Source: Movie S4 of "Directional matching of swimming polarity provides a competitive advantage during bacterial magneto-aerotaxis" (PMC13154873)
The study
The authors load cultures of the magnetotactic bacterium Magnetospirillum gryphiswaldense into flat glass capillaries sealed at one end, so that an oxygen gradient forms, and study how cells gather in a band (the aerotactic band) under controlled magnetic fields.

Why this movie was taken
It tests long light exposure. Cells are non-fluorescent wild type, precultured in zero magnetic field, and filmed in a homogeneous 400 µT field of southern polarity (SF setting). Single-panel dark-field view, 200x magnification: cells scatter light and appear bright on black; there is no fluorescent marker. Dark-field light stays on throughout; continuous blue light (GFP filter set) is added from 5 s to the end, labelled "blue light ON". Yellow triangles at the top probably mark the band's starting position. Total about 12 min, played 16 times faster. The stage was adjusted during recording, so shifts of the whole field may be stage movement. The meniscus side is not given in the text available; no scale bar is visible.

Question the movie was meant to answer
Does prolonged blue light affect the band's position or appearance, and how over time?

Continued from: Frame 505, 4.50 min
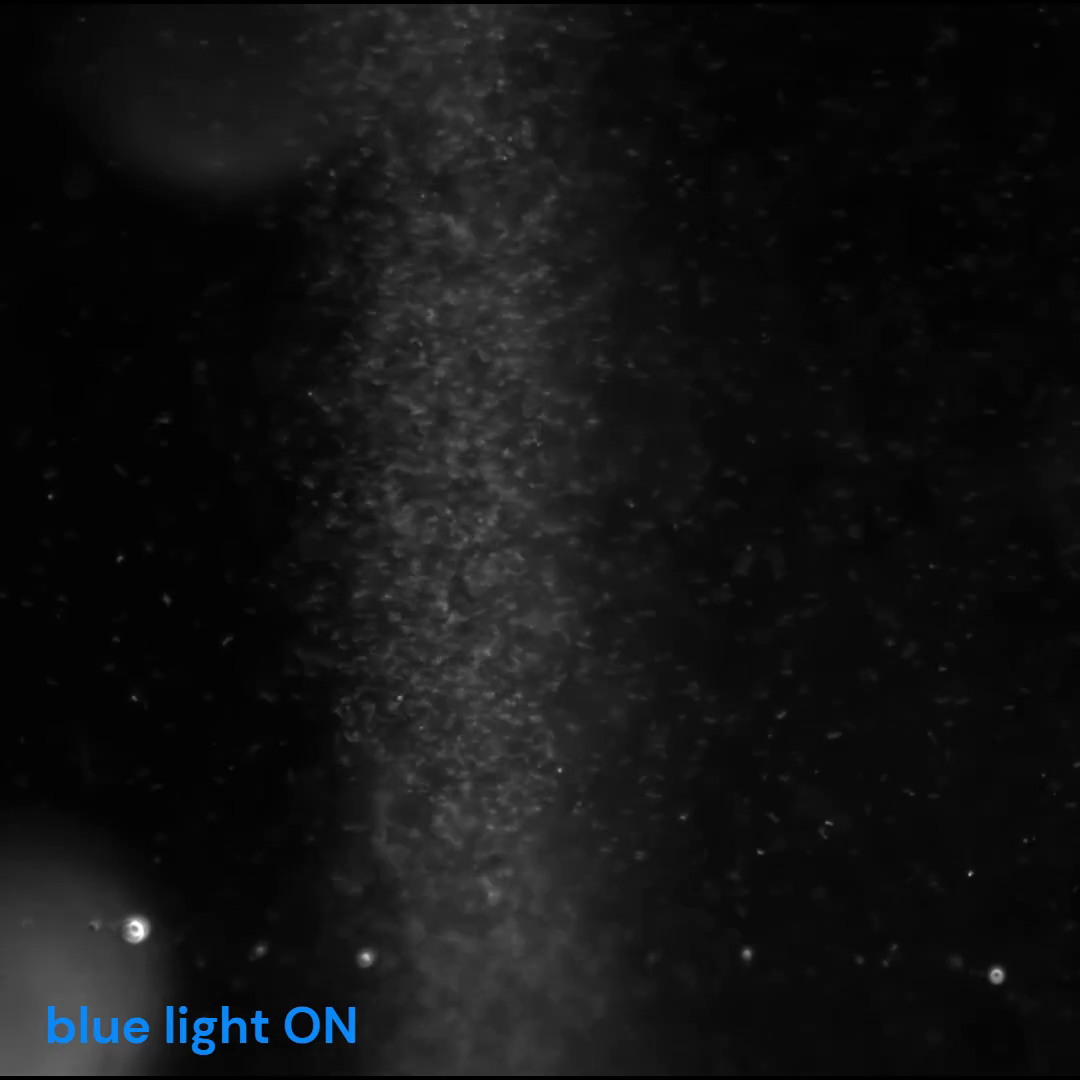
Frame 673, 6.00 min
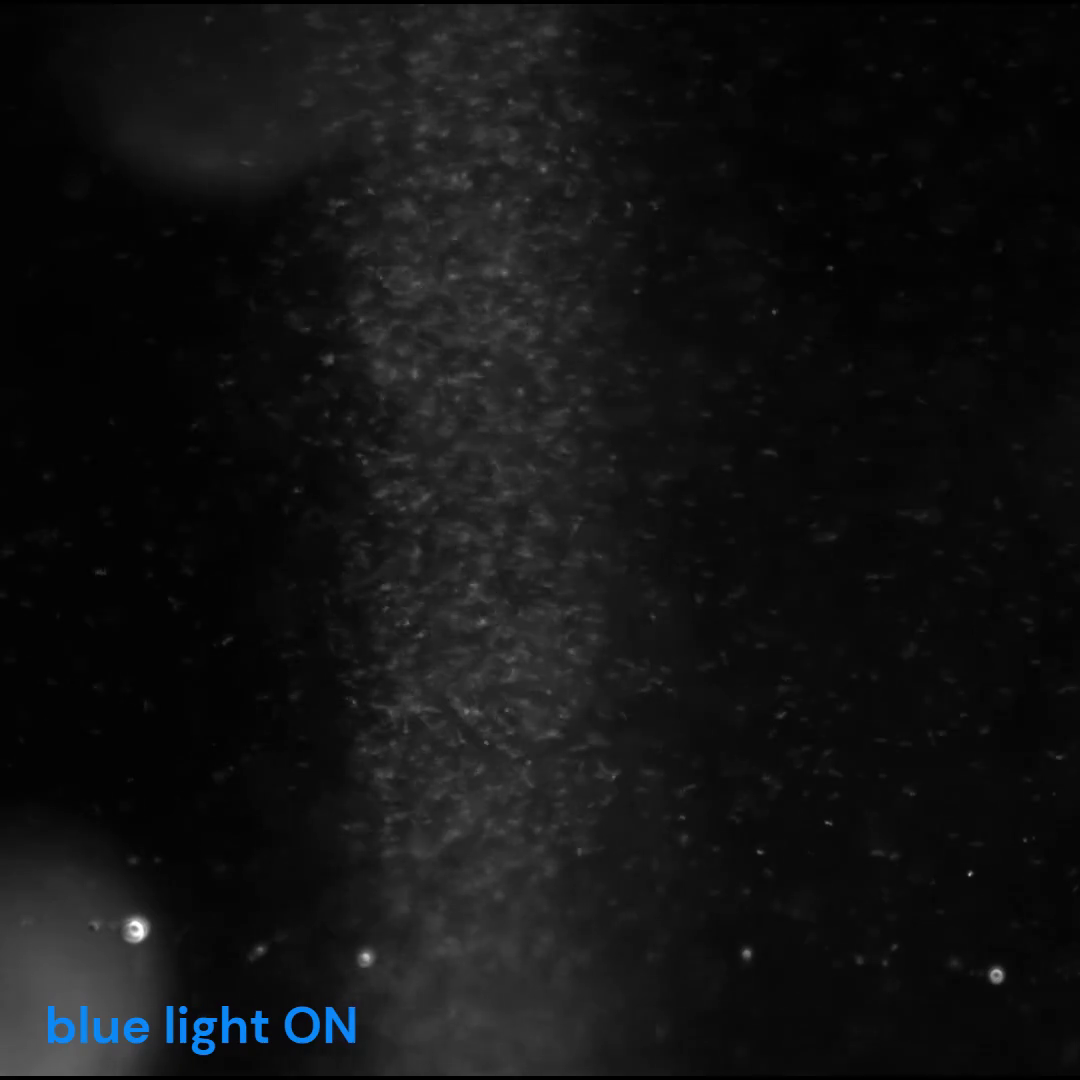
The band stops migrating. Measured against the unmoved stuck particles, its centre reaches its farthest point near 5 min, about nine starting widths from where it began, and by 6 min any movement back is only about a twentieth of its present width. Under continuous light the cells have therefore reached a turning point, or a short plateau, at a strongly displaced position. This is what a new balance between oxygen supply and the cells' changed uptake or oxygen tolerance would produce. The halt weakens the idea that a constant background drift sustained the late movement.

The cells are spreading within the band: its leading edge stays almost fixed, but its trailing edge has moved back by roughly a tenth of the band's width. The crest dims while the stuck particles remain bright, and total scattered light falls by less, so spreading explains part of the dimming and some cells may also be leaving the focal plane or the field. No second accumulation appears nearby. The leading fringe has not widened much further, which argues against progressive failure of reversals. Many streaks still lie across the band, consistent with persistent magnetic alignment.

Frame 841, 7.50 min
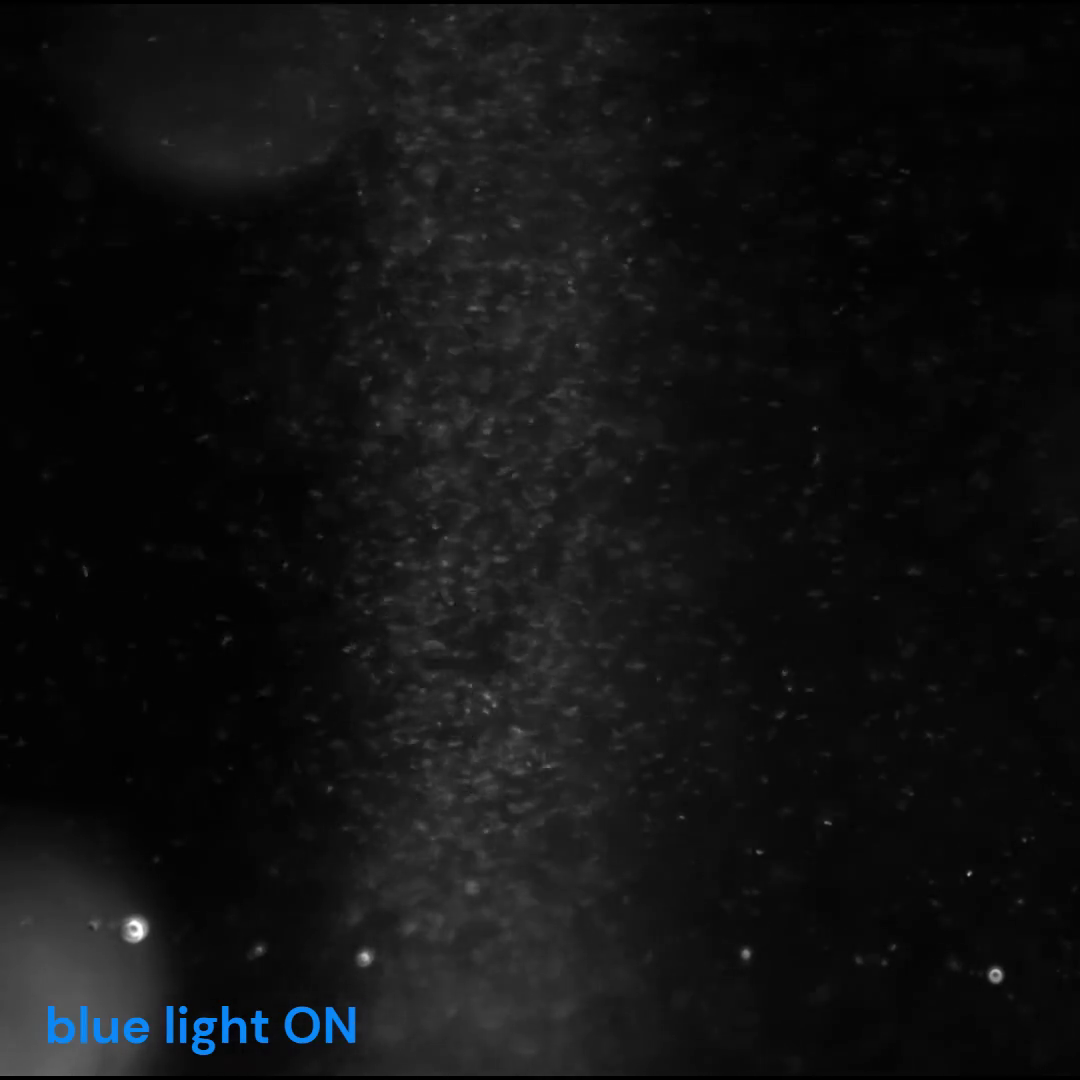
The band begins to slip back toward its starting side under continuous blue light, while its cells become less tightly concentrated. Its centre moves back by about a tenth of the band's width relative to the stuck particles, a slow trend that exceeds the fluctuation along the way. The trailing edge, especially in the upper part, moves back farther than the leading edge, so the band is both returning slightly and spreading.

The crest has dimmed by roughly another 15% while the particles stay bright. Total scattered light across the field falls about half as much, so spreading explains part of the dimming and some cells have probably left the focal plane or field. Fewer or less active cells would take up less oxygen. Oxygen would then penetrate deeper from the probable meniscus side, shifting the preferred contour back toward the start and flattening the gradient, which would widen the band. Light damage could cause this: in other work, these cells steadily lost swimming speed under intense blue illumination (PMC6817740). Less precise reversals or a changing oxygen preference remain possible. Many streaks still lie across the band, so magnetic alignment persists.

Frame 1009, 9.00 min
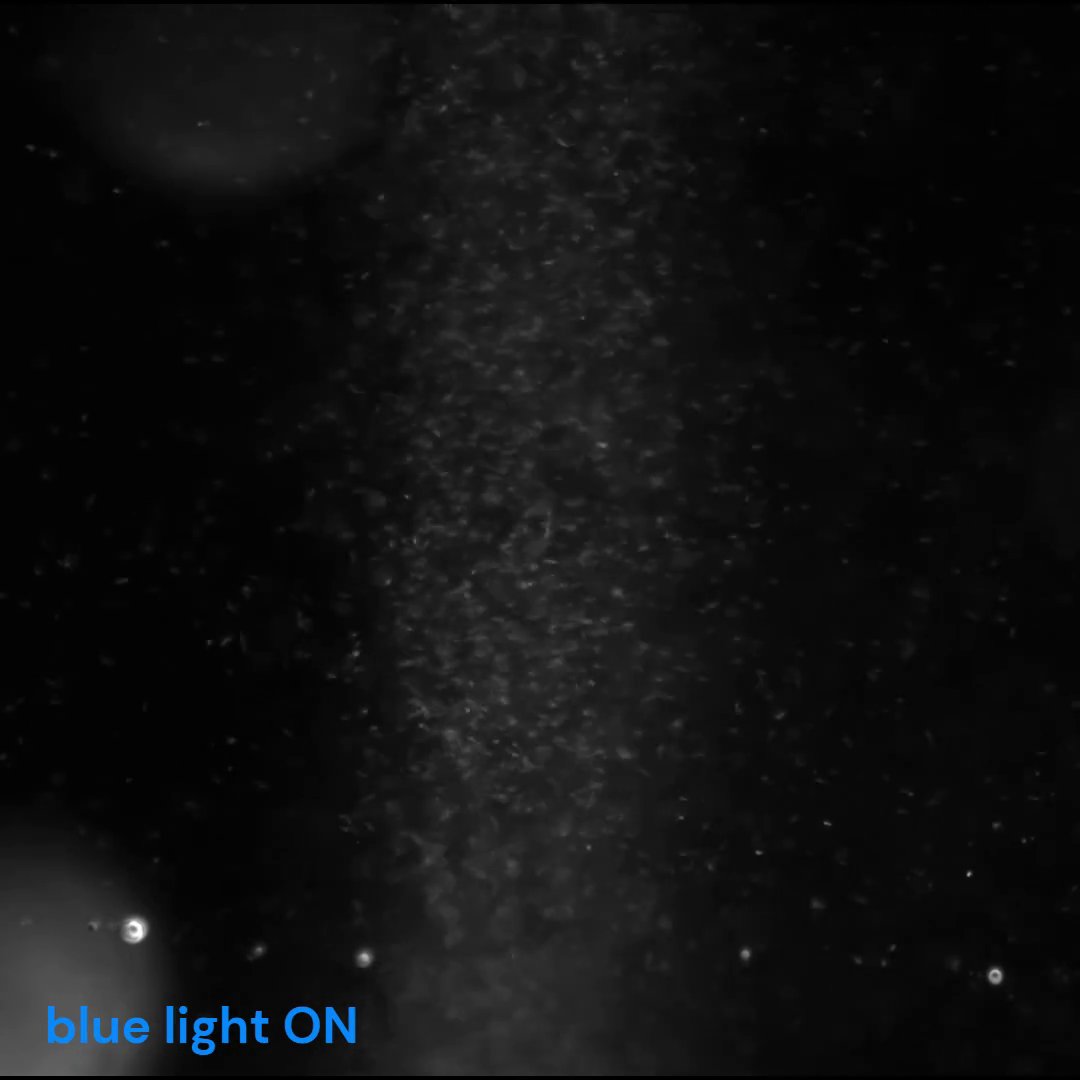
The band continues its slight return toward its starting side, even though the blue light is still on. Its leading edge lies about a tenth of the band's width farther back relative to the unmoved stuck particles, and its trailing edge somewhat more, so the band is also still widening. The shift is gradual and uneven, but it continues the trend of the previous interval.

The band has also dimmed slightly further, with cells sparser while the particles stay bright. If the sparse flank faces the meniscus, fewer or less active cells consuming oxygen would let it penetrate deeper, so the preferred contour would retreat in just this direction. The dimming and the return could therefore share one cause, such as gradual light damage or cells leaving the lit zone. Partial recovery of the original oxygen preference, or slow background flow, would look similar.

The upper part of the band returns more than the lower part, so the band now leans slightly the opposite way from its original slant. Many streaks still lie across the band, although some cells are tilted or curved, and most remain confined, so alignment and reversals evidently persist.

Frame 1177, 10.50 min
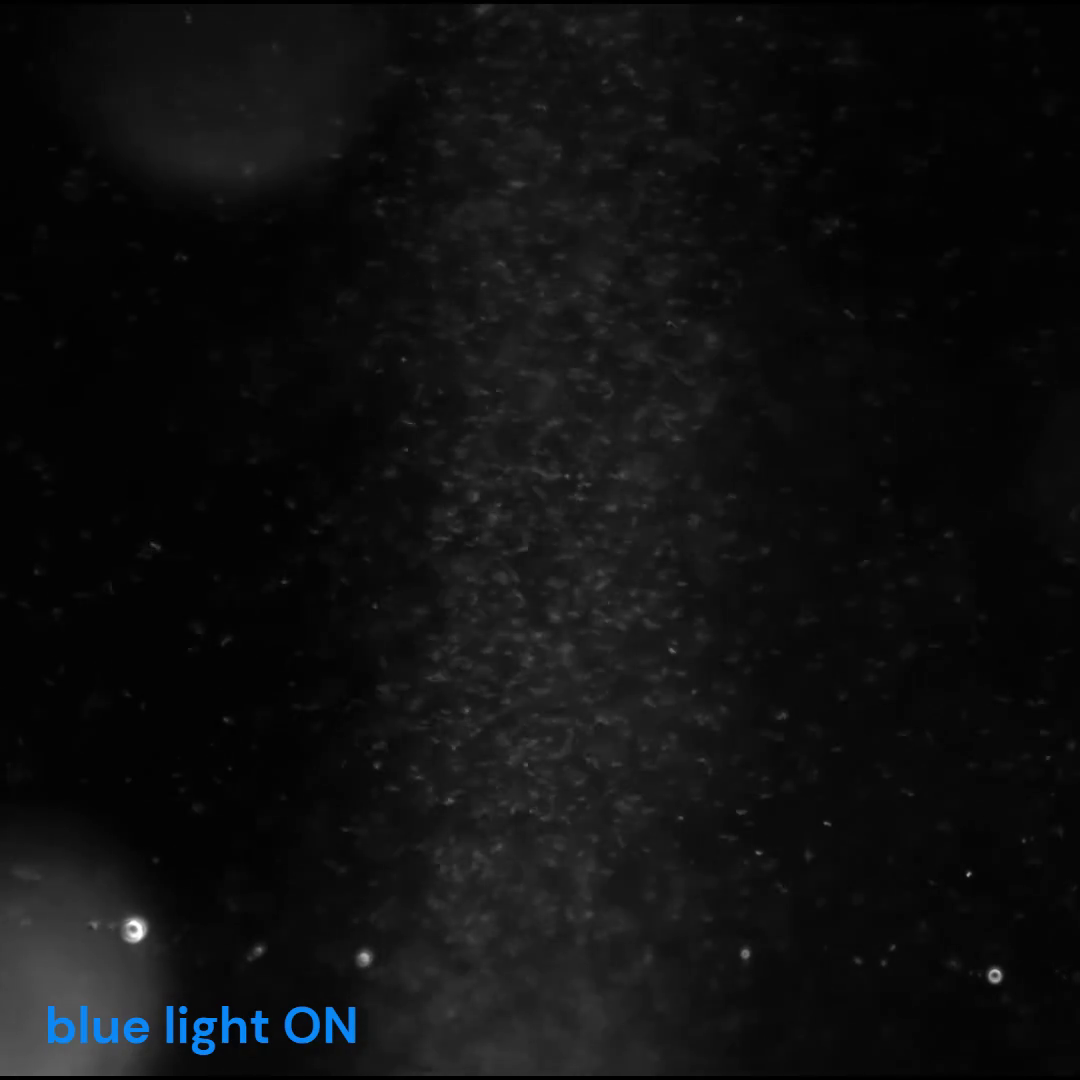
The band continues its slow return toward its starting side under continuous blue light. Through its middle, the leading edge has retreated by roughly a tenth of the band's width past the stuck particles, and the trailing edge a little more. The drift is uneven, with fluctuations along the way. The retreat is tiny compared with the earlier advance, so the population remains strongly displaced. The upper part again retreats somewhat more than the lower, increasing the new, opposite lean.

Its cells are also fainter and less distinct from the flanks, while the stuck particles stay bright. Total scattered light in the field falls along with the crest, and the flanks do not brighten in return, so spreading alone cannot account for the dimming; cells are probably leaving the focal plane or field, or scattering less. A thinner or less active population would use less oxygen and let the contour move back from the probable meniscus side, which fits the return, though a changing oxygen preference or slow flow remains possible. Many streaks still lie across the band, so magnetic alignment largely persists, and the remaining confinement implies that many cells still reverse.

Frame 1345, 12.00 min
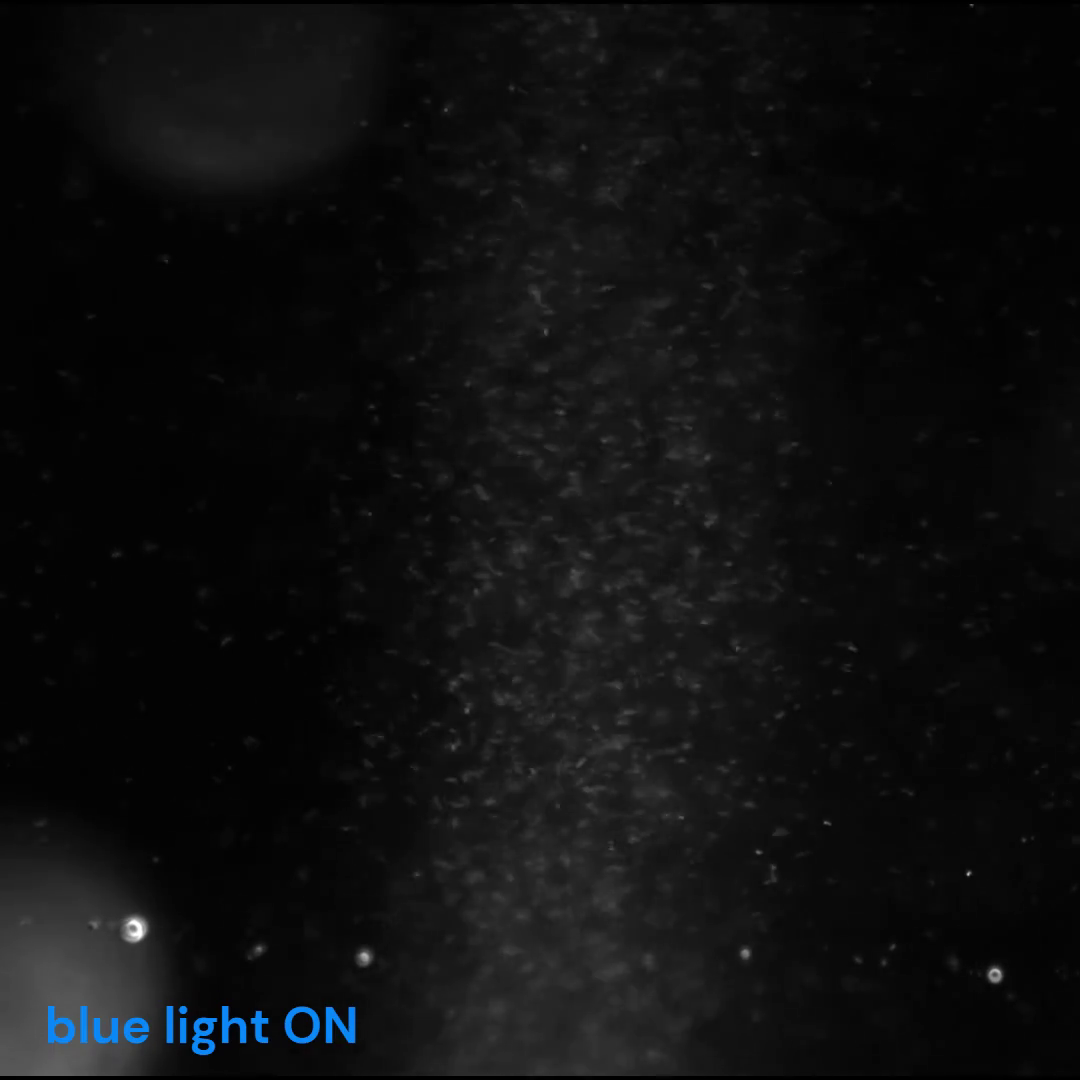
The band is still creeping back toward its starting side under continuous blue light. In its lower part, the leading edge has pulled away from a stuck particle it had been touching, and both edges have moved back by 10-15% of the band's width, so this is mainly translation during this interval, although the steps are uneven and the upper part remains farther back than the lower.

With the meniscus probably ahead of the sparse flank, declining oxygen uptake by a thinning or light-damaged population would draw the preferred contour back this way. Recovery of the original oxygen preference or slow flow would look similar.

The cells remain dim and loosely packed, and many streaks still lie across the band, so alignment and reversals persist. Over the movie, prolonged light coincides with a displacement of about nine starting widths, then dimming, broadening and a return of roughly a tenth of that distance. Without a dark control in this recording or oxygen measurements, the movie alone cannot establish the mechanism.

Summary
Magnetospirillum gryphiswaldense cells respire oxygen diffusing in from the meniscus and reverse when they stray from their preferred low level, so they gather in a band. The field aligns swimming along the capillary. At 0 min the band was narrow and dense, already drifting slightly.

Within about 3 s of blue light it moved roughly eight times faster toward the sparse flank. By 0.56 min (labels are real elapsed time) it had crossed about three and a half of its initial widths. It slowed through 1.88 min, sped up briefly after the second stage shift, and reached its farthest point near 5 min, about nine widths from its start. It then crept back through 12 min.

The band widened by about a quarter within the first 20 s and was about twice its initial width at the end. The meniscus side is not given for this movie. In the study's short-exposure recordings blue light drives bands toward the meniscus, and in the wild type the meniscus flank is the nearly empty one, so the cells here probably also moved toward the meniscus. Reduced respiration would push them the other way. A raised oxygen tolerance or faster oxygen consumption is more likely, but unproven.

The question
Yes for position and appearance, with cause supported by the companion movies. During prolonged blue light the band shifted rapidly to 0.56 min, more slowly to 1.88 min, and was nearly at its limit by 4.5 min, measured against fixed landmarks through the stage shifts. From 3 to 12 min its crest dimmed by more than half and total scattered light fell by about a third, while stuck particles stayed bright, so the dimming is more than spreading. The band never dispersed completely, and it regained about a tenth of its displacement with the light still on.

The sharp acceleration at light onset implicates the light beyond the slow earlier drift. Companion movies agree: short blue exposure shifts wild-type and magnetosome-less bands, which move back after light-off, while green light gives no comparable shift in the mutant. This recording itself has no unlit control or light-off period, so how the late changes depend on light, and the mechanism, remain unsettled.

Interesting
1. The band lost its initial slant by about 2.5 min, so its lower part travelled farther, and then leaned slightly the opposite way by 12 min because its upper part returned farther. The oxygen contour may be reshaped as the cells move, or illumination may be uneven. The change in slant is clear, its cause uncertain. Image the meniscus, map the light and reverse the illumination pattern.

2. The combination of travel toward the probable meniscus and a doubled width resembles the phenotype of cells lacking the flavin-bearing receptor CetBA2, whose bands lie nearer the meniscus and are up to twice as wide (PMC12442639). Blue light might therefore weaken an oxygen-repellent signal. The resemblance is real, the link speculative. Test the receptor mutant under blue light, with oxygen measured by a compatible sensor.

3. From about 5 to 12 min the band dimmed, widened and slid back together. Fewer or light-damaged cells consuming less oxygen would produce all three if the meniscus is on the sparse side. The trends are clear, the shared cause is a hypothesis. Track single-cell speed and reversals, count cells outside the lit field, and add light-off controls.

